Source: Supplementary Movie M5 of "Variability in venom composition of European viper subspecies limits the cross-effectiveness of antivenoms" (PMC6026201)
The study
The authors compare the two venoms on cultured neurons and in mice, and test how two antivenoms act against them. On cultured neurons, the shape of the neurites over time is their readout for a class of snake phospholipase A2 toxins that act on nerve endings.

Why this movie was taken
V. aspis venom was separated by size exclusion chromatography into five fractions. The peak with the putative phospholipase band was tested on its own; the other peaks were re-mixed and added to neurons, as filmed here. The cells are primary rat cerebellar granule neurons, 6 to 8 days in culture, untransfected. The image is greyscale with no fluorescent marker described, one panel, live on an inverted microscope with a 63x objective. A printed clock runs from 0 to 90 min over 7 frames. The dose is not given in the main text, and no scale bar is visible.

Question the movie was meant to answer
Does the shape of the neurites or cell bodies change after the re-mixed fractions are added, and if so, when and where?

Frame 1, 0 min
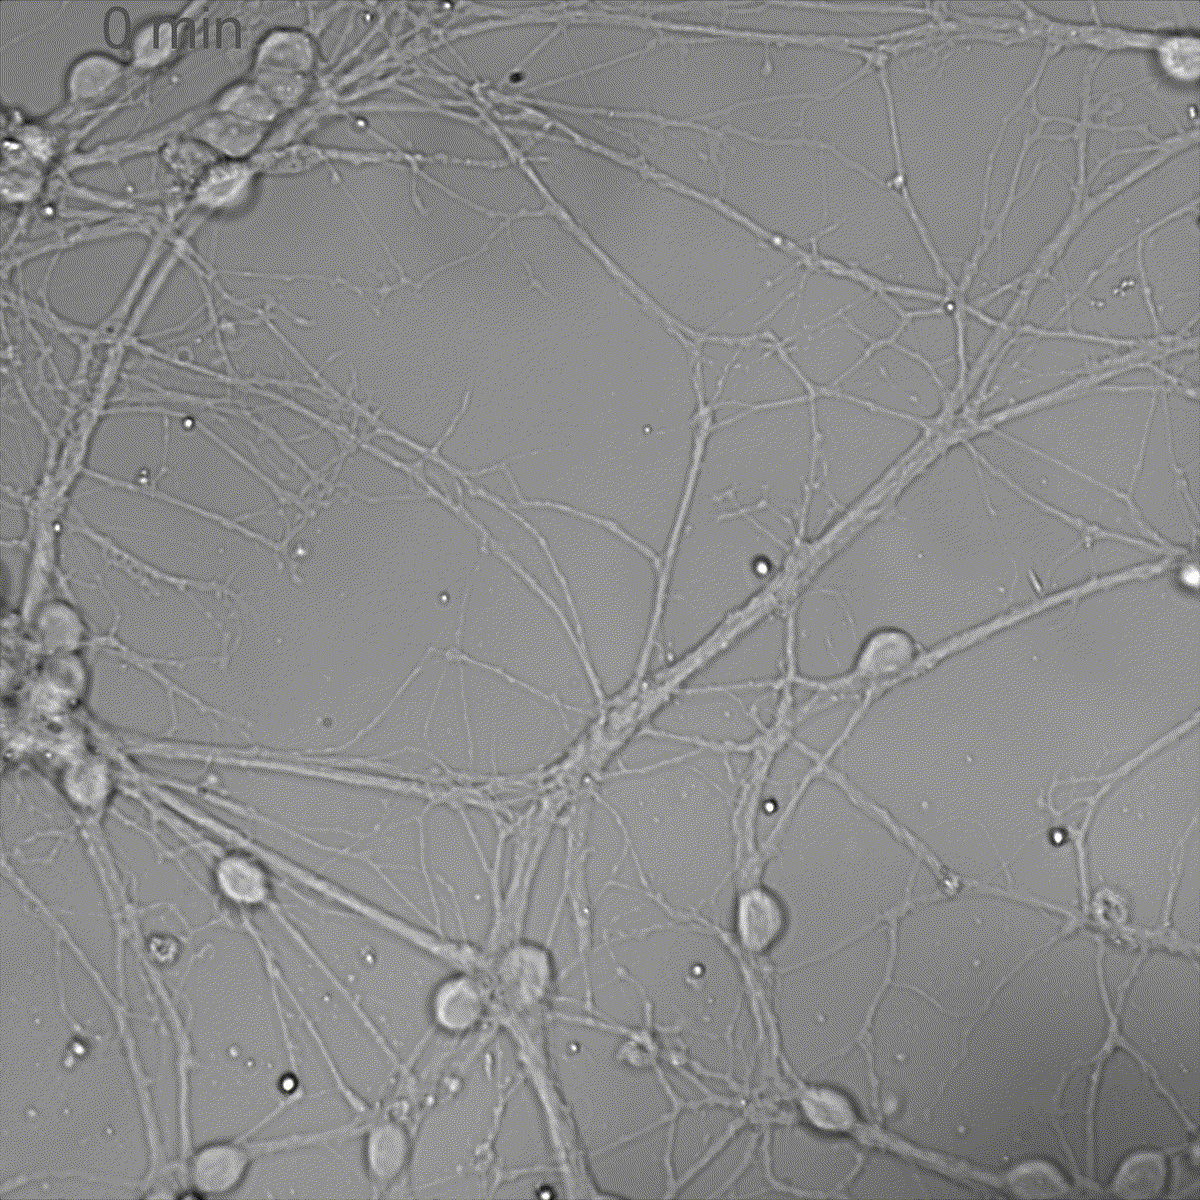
These are rat cerebellar granule neurons, small glutamatergic cells that rebuild a network in culture. Their compact cell bodies sit singly or in clumps, and their neurites run together in thick, taut fascicles from which fine branches spread over the substrate. Membrane tension and adhesion, together with the microtubule and actin cytoskeleton inside, keep each process slender, while ion pumps and low resting calcium hold its volume steady. In other work, snake presynaptic phospholipases A2 hydrolyse membrane phospholipids at nerve endings. The lysophospholipids and fatty acids released promote vesicle fusion and let calcium in, and neurites swell into rounded bulges. Here the peak with the putative phospholipase has been left out, so the experiment asks whether the remaining venom proteins can cause bulging by themselves. Viper venoms also carry proteases, which could instead loosen adhesion and make neurites retract.

At 0 min the network looks largely healthy. The cell bodies are mostly smooth and rounded, the fascicles between clusters are continuous and straight, and the fine branches, including those fanning out below the left-hand cluster, are nearly all thin without rows of bulges. One exception is a short dotted strand lying along a branch just above that cluster, so a little beading or debris predates any treatment effect. A few granular, shrunken bodies are probably neurons that had already died in culture, so they should not be counted as a venom effect. Contrast comes from refractive index, so this shows shape but not calcium or synaptic activity.

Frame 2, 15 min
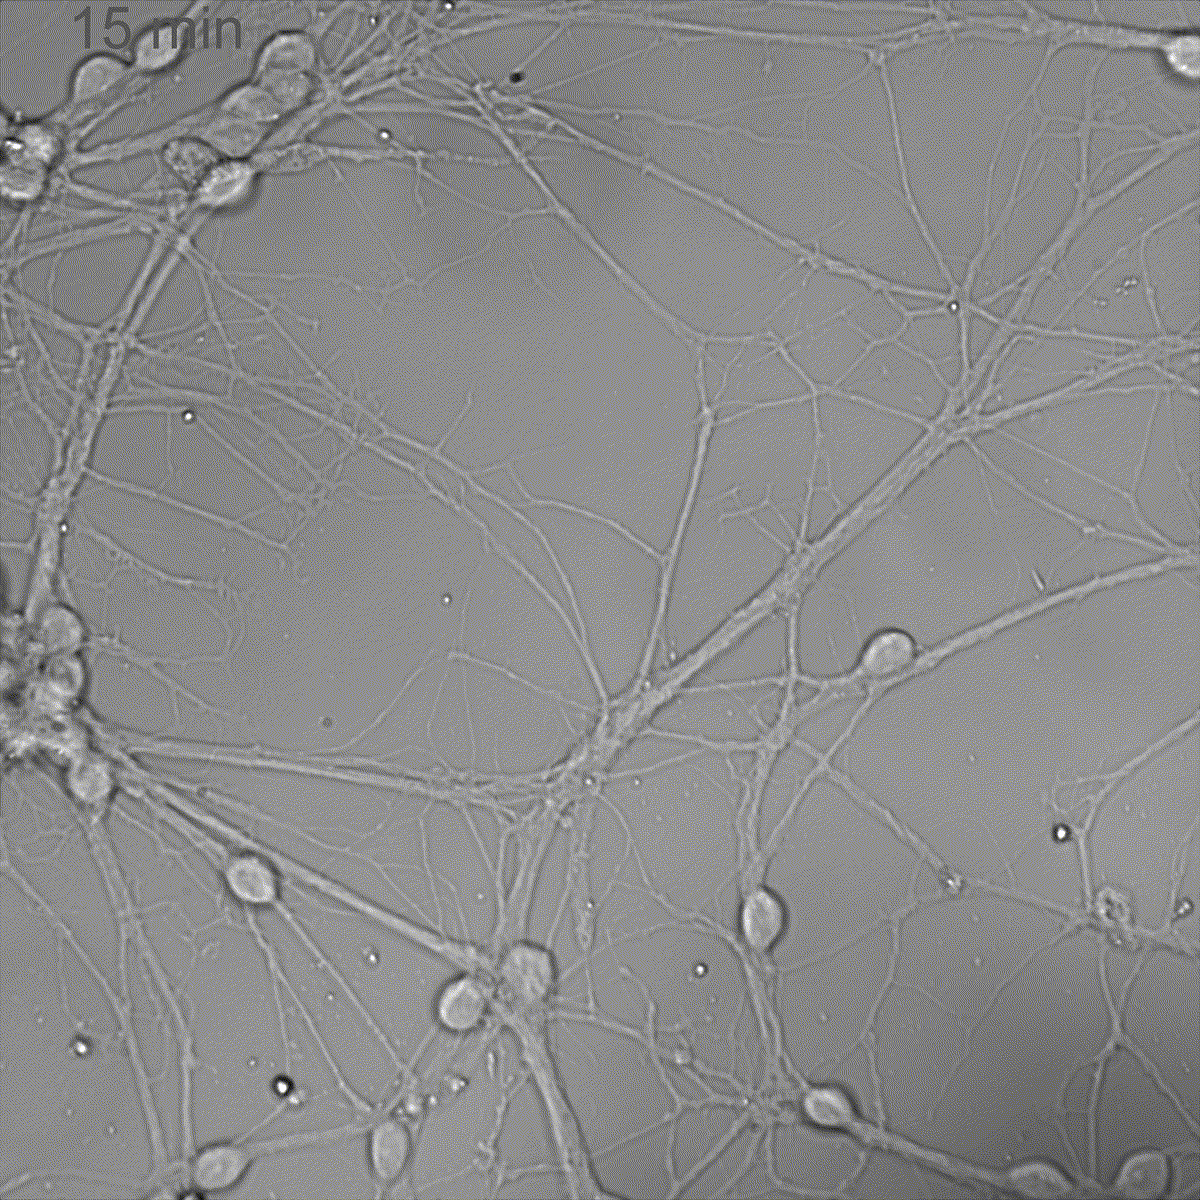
The living neurons keep their neurites slender through the first 15 minutes with the re-mixed fractions. The thick fascicles stay taut and continuous, and the fine branches below the left-hand cluster show no new rows of bulges. The cytoskeleton and adhesion to the substrate therefore seem intact at this resolution, with no sign of protease-driven retraction. Volume is less certain: the outlines of seven separate cell bodies have a median area about 8% smaller than at the start, with some unchanged and others already 13 to 17% smaller. That is too small and uneven to interpret yet. Subtler changes in calcium or vesicle release would not show here.

Two small granular bodies, one below the left-hand cluster and one near the lower junction of neurites, have disappeared while the neurites around them stayed put. That supports the reading that they were dead, loosely held remnants, probably carried off by the medium. The neuron lying against the fascicle from the left-hand cluster has slid a fraction of its diameter relative to its neighbours, probably through ordinary tension or soma motility, since its processes remain attached and unswollen. A slower effect is still possible.

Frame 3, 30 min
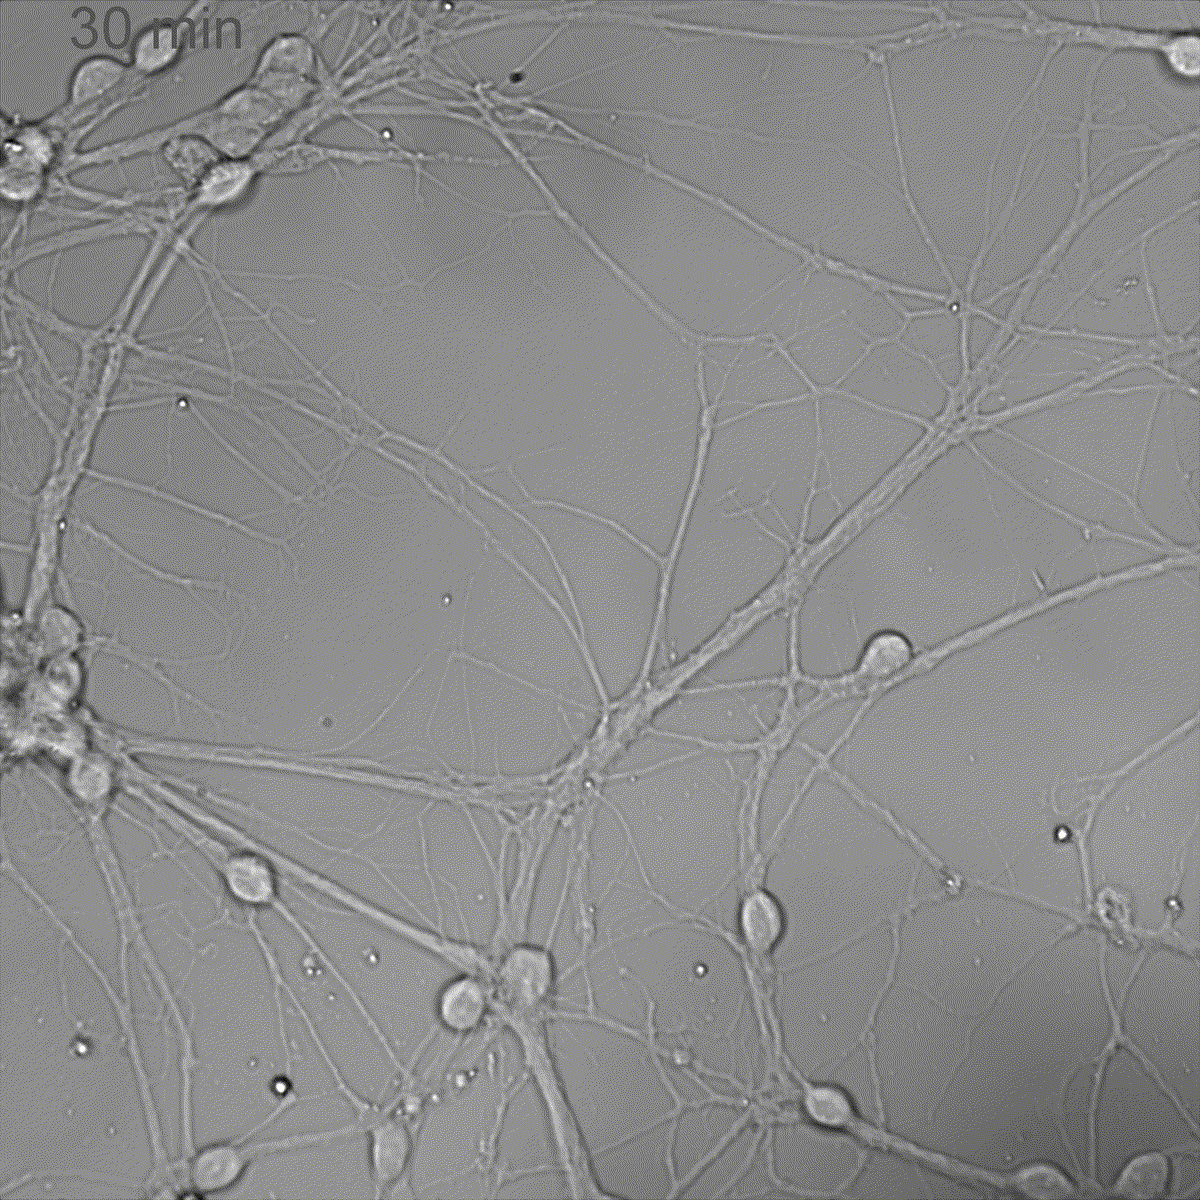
The neurons keep their neurite shape at 30 minutes, but their cell bodies are now becoming smaller. Seven separate somata have lost a median of about 13% of their outlined area since the start, though their borders stay smooth. Water loss or rounding up from the substrate could both do this. The re-mixed fractions have not produced the rounded bulges expected of a presynaptic phospholipase. The fascicles leaving the left-hand cluster remain straight and continuous, with slender processes on the neuron beside them, and the network's junctions stay in place, which argues against substantial proteolysis of the adhesions that hold the neurites under tension. The dotted strand that lay along a branch above the cluster has cleared, the opposite of progressive beading.

Some of the finest branches to the right of the cluster look fainter, but their courses are largely unchanged. A slight focus shift could explain this, so I would not call it retraction. Small refractile granules have appeared among the neurites below the neuron beside the fascicle, and others have shifted near the oval neuron at the lower edge. They are probably cell remnants moving in the medium, since the neighbouring neurites are not swollen. Membrane or calcium changes too small to alter shape remain possible.

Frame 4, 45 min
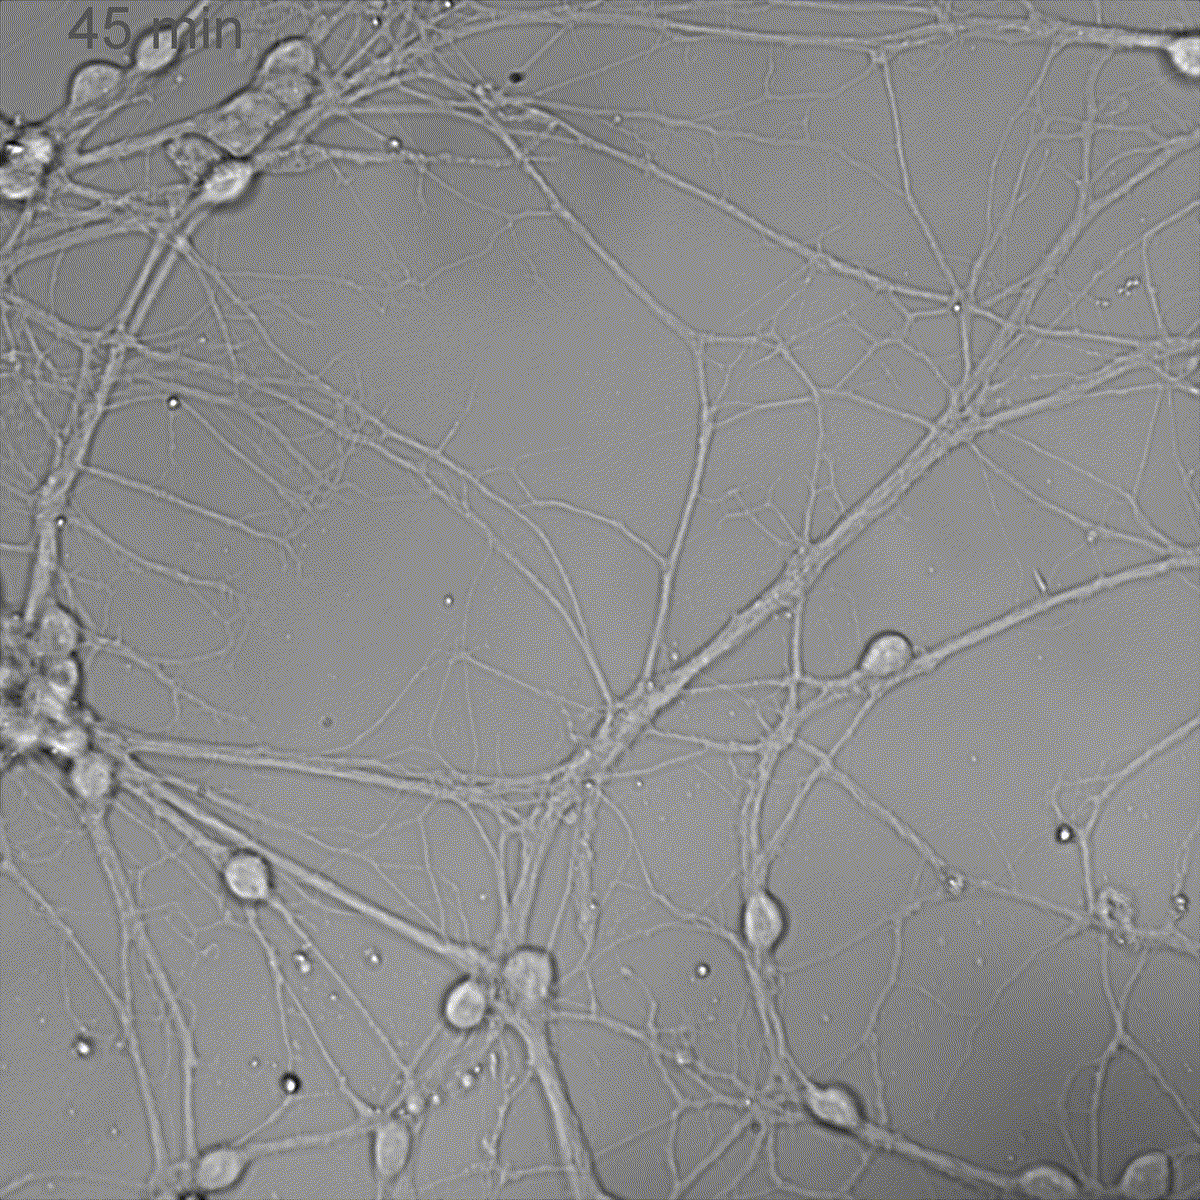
The neurons keep their neurite architecture at 45 minutes, with no bulging, while their cell bodies go on shrinking in outline. Seven separate somata now have a median area about 20% below the start, and all seven are smaller. They also look brighter against darker rims, as expected if the cytoplasm is becoming denser or the cell body is drawing up into a thicker shape. The fascicles from the left-hand cluster remain straight and continuous, and the two processes descending from the neuron beside them stay slender. The cytoskeleton and adhesions of the neurites are therefore probably coping, but soma volume or spread area is not being held.

The fine branches to the right of the cluster, which looked fainter at 30 minutes, are distinct again along the same courses. That supports a focus change rather than retraction. The small granules below the neuron beside the fascicle have shifted and regrouped while neighbouring neurites stayed put, as expected of loose remnants. In the upper-left clump, some cell bodies look more granular and their borders less clear, but their overall outlines persist. Focus could explain this too, so it is not yet evidence of injury.

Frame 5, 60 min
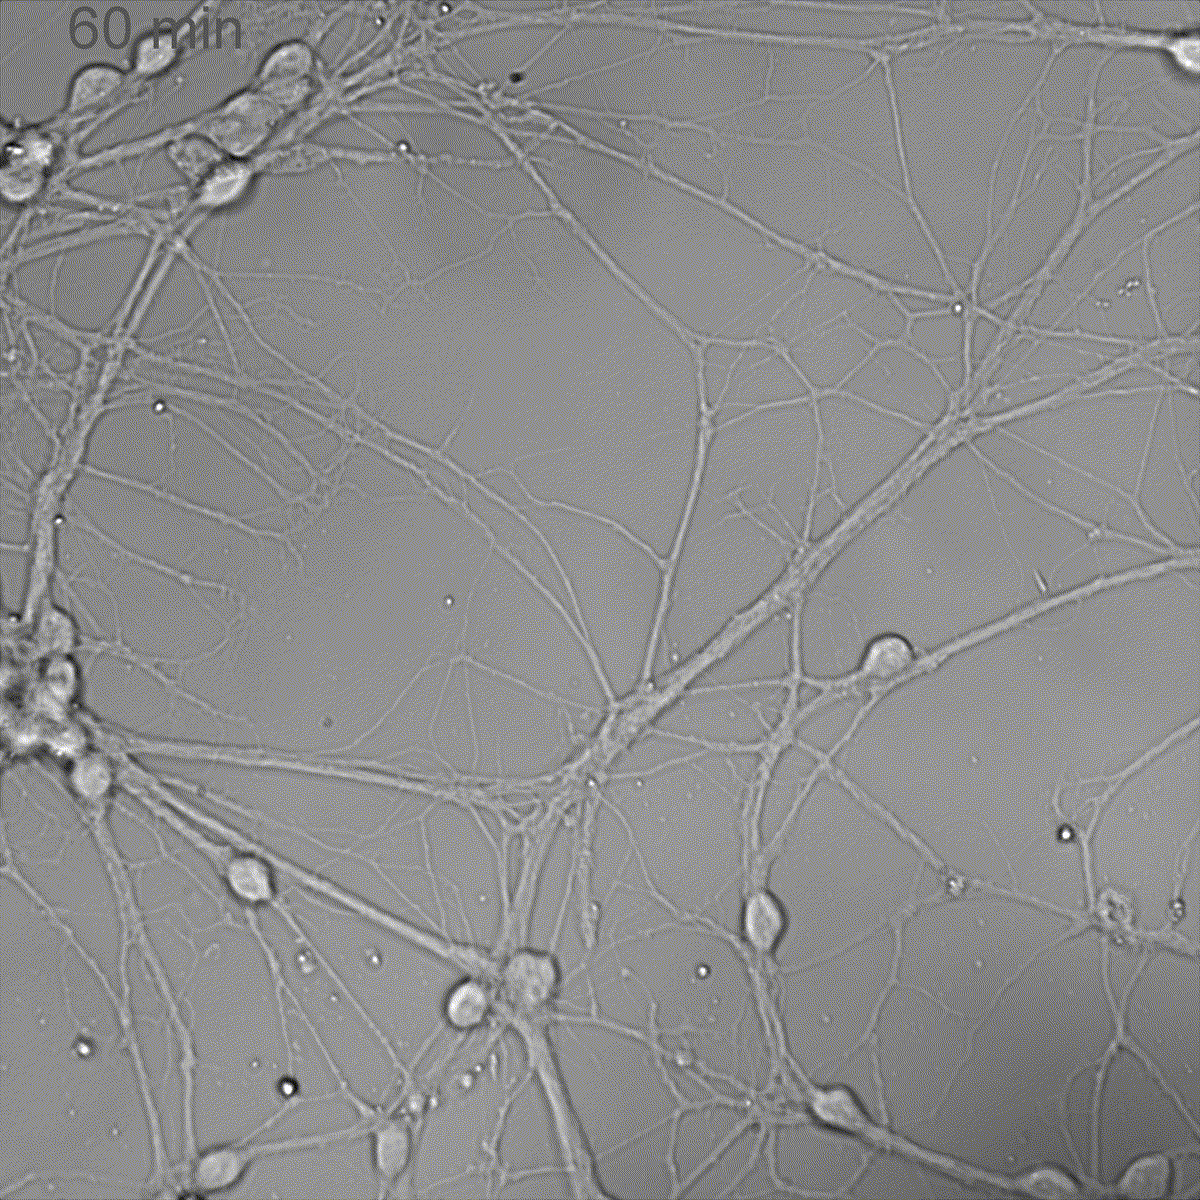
The neurons still hold their neurite shape at 60 minutes, with no delayed swelling, but the shrinkage of the cell bodies has become general. All seven separate somata followed are at least 16% smaller in outline than at the start, with a median loss of about 24%. Loose refractile beads beside them keep their size, so a focus change is unlikely to be the cause. The fascicles from the left-hand cluster remain taut, and the two processes descending from the neuron beside them are still slender and without new rounded bulges. The small thickenings on the neighbouring descending neurites were already there at 45 minutes and have not grown, so they are probably ordinary varicosities or branch points. Adhesion is holding, but soma volume or spread area is not.

In the upper-left clump, the cell bodies that looked granular and poorly bounded at 45 minutes are starting to show clearer borders again. Focus may contribute, and neighbours drawing apart as they shrink would also sharpen the borders. The row of rounded granules near the lower oval neuron persists without spreading along its neurites, which fits old remnants better than new bulging. Smaller effects on calcium or transmitter release remain untested here.

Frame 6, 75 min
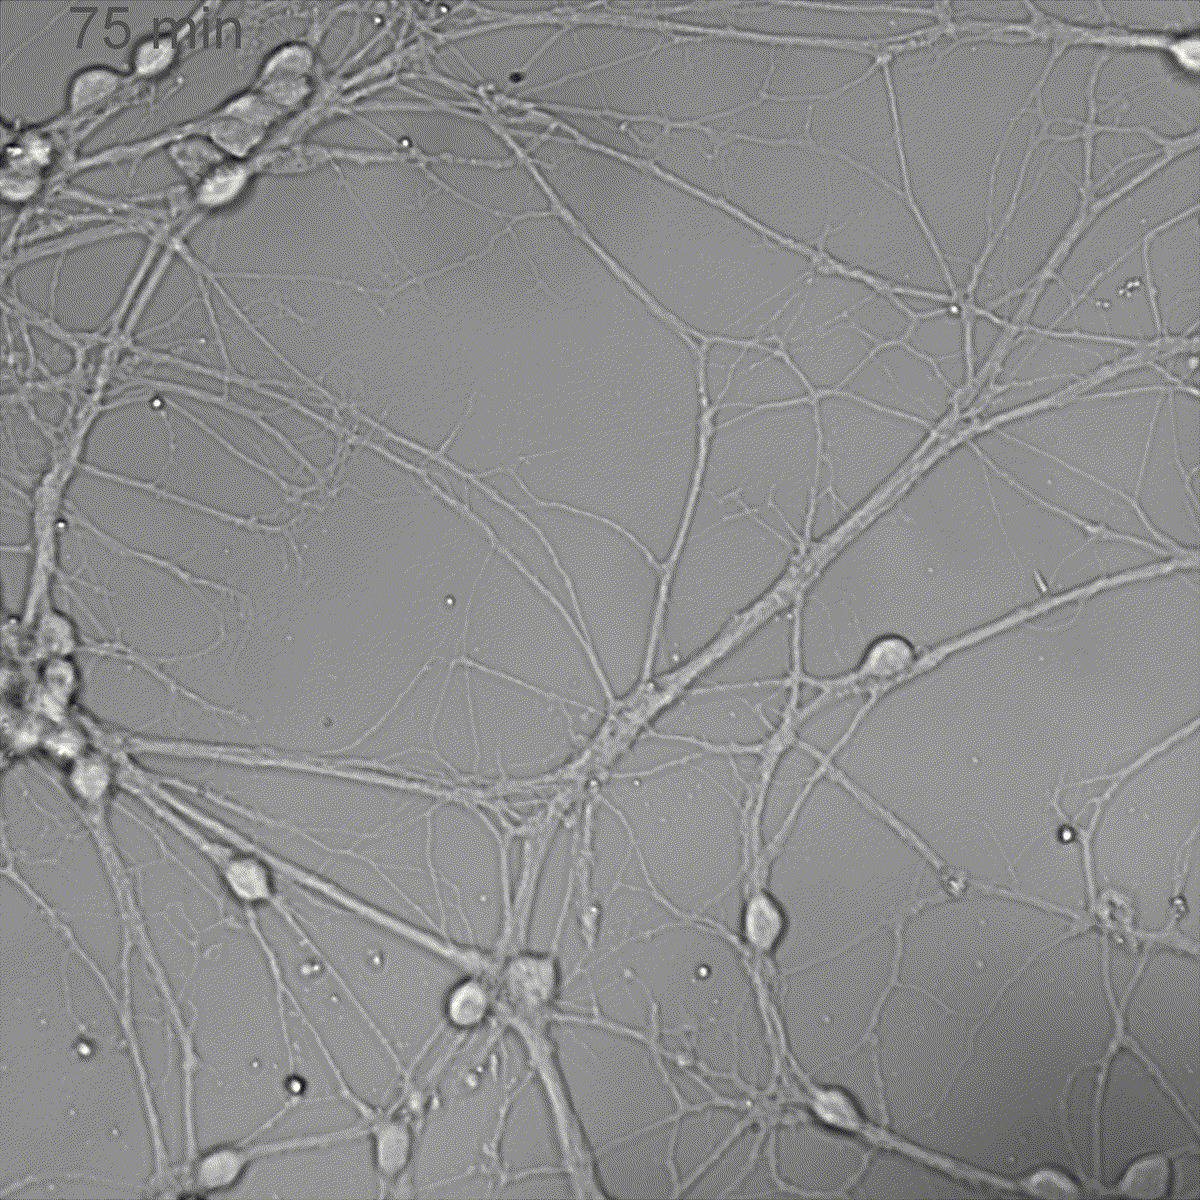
The neurons keep slender neurites at 75 minutes, with still no phospholipase-like bulging, while their cell bodies continue to contract to a median of about 72% of their starting outline. Their brighter interiors and stronger dark rims fit dehydration or drawing up of the soma; the image cannot separate these. The neuron beside the left-hand fascicles remains attached, with descending processes whose small thickenings have not grown, so the contraction is not accompanied by general detachment.

A local change begins on the process hanging below the central junction. Its flat, irregular end has gathered into a thicker, more refractile tip without yet moving back, which may be an early retraction or a remnant contracting.

The row of granules near the lower oval neuron is much the same as at 60 minutes, and the pair below the neuron beside the fascicle has turned while the neurites next to it stayed put. Bulges within a neurite should stay anchored along it, so the turning supports loose remnants for that pair. Delicate loops beside the neurites descending from the left-hand cluster are easier to see; these could be fine branches remodelling, but a small focus change is as likely. Changes in calcium or transmitter release would still go unseen.

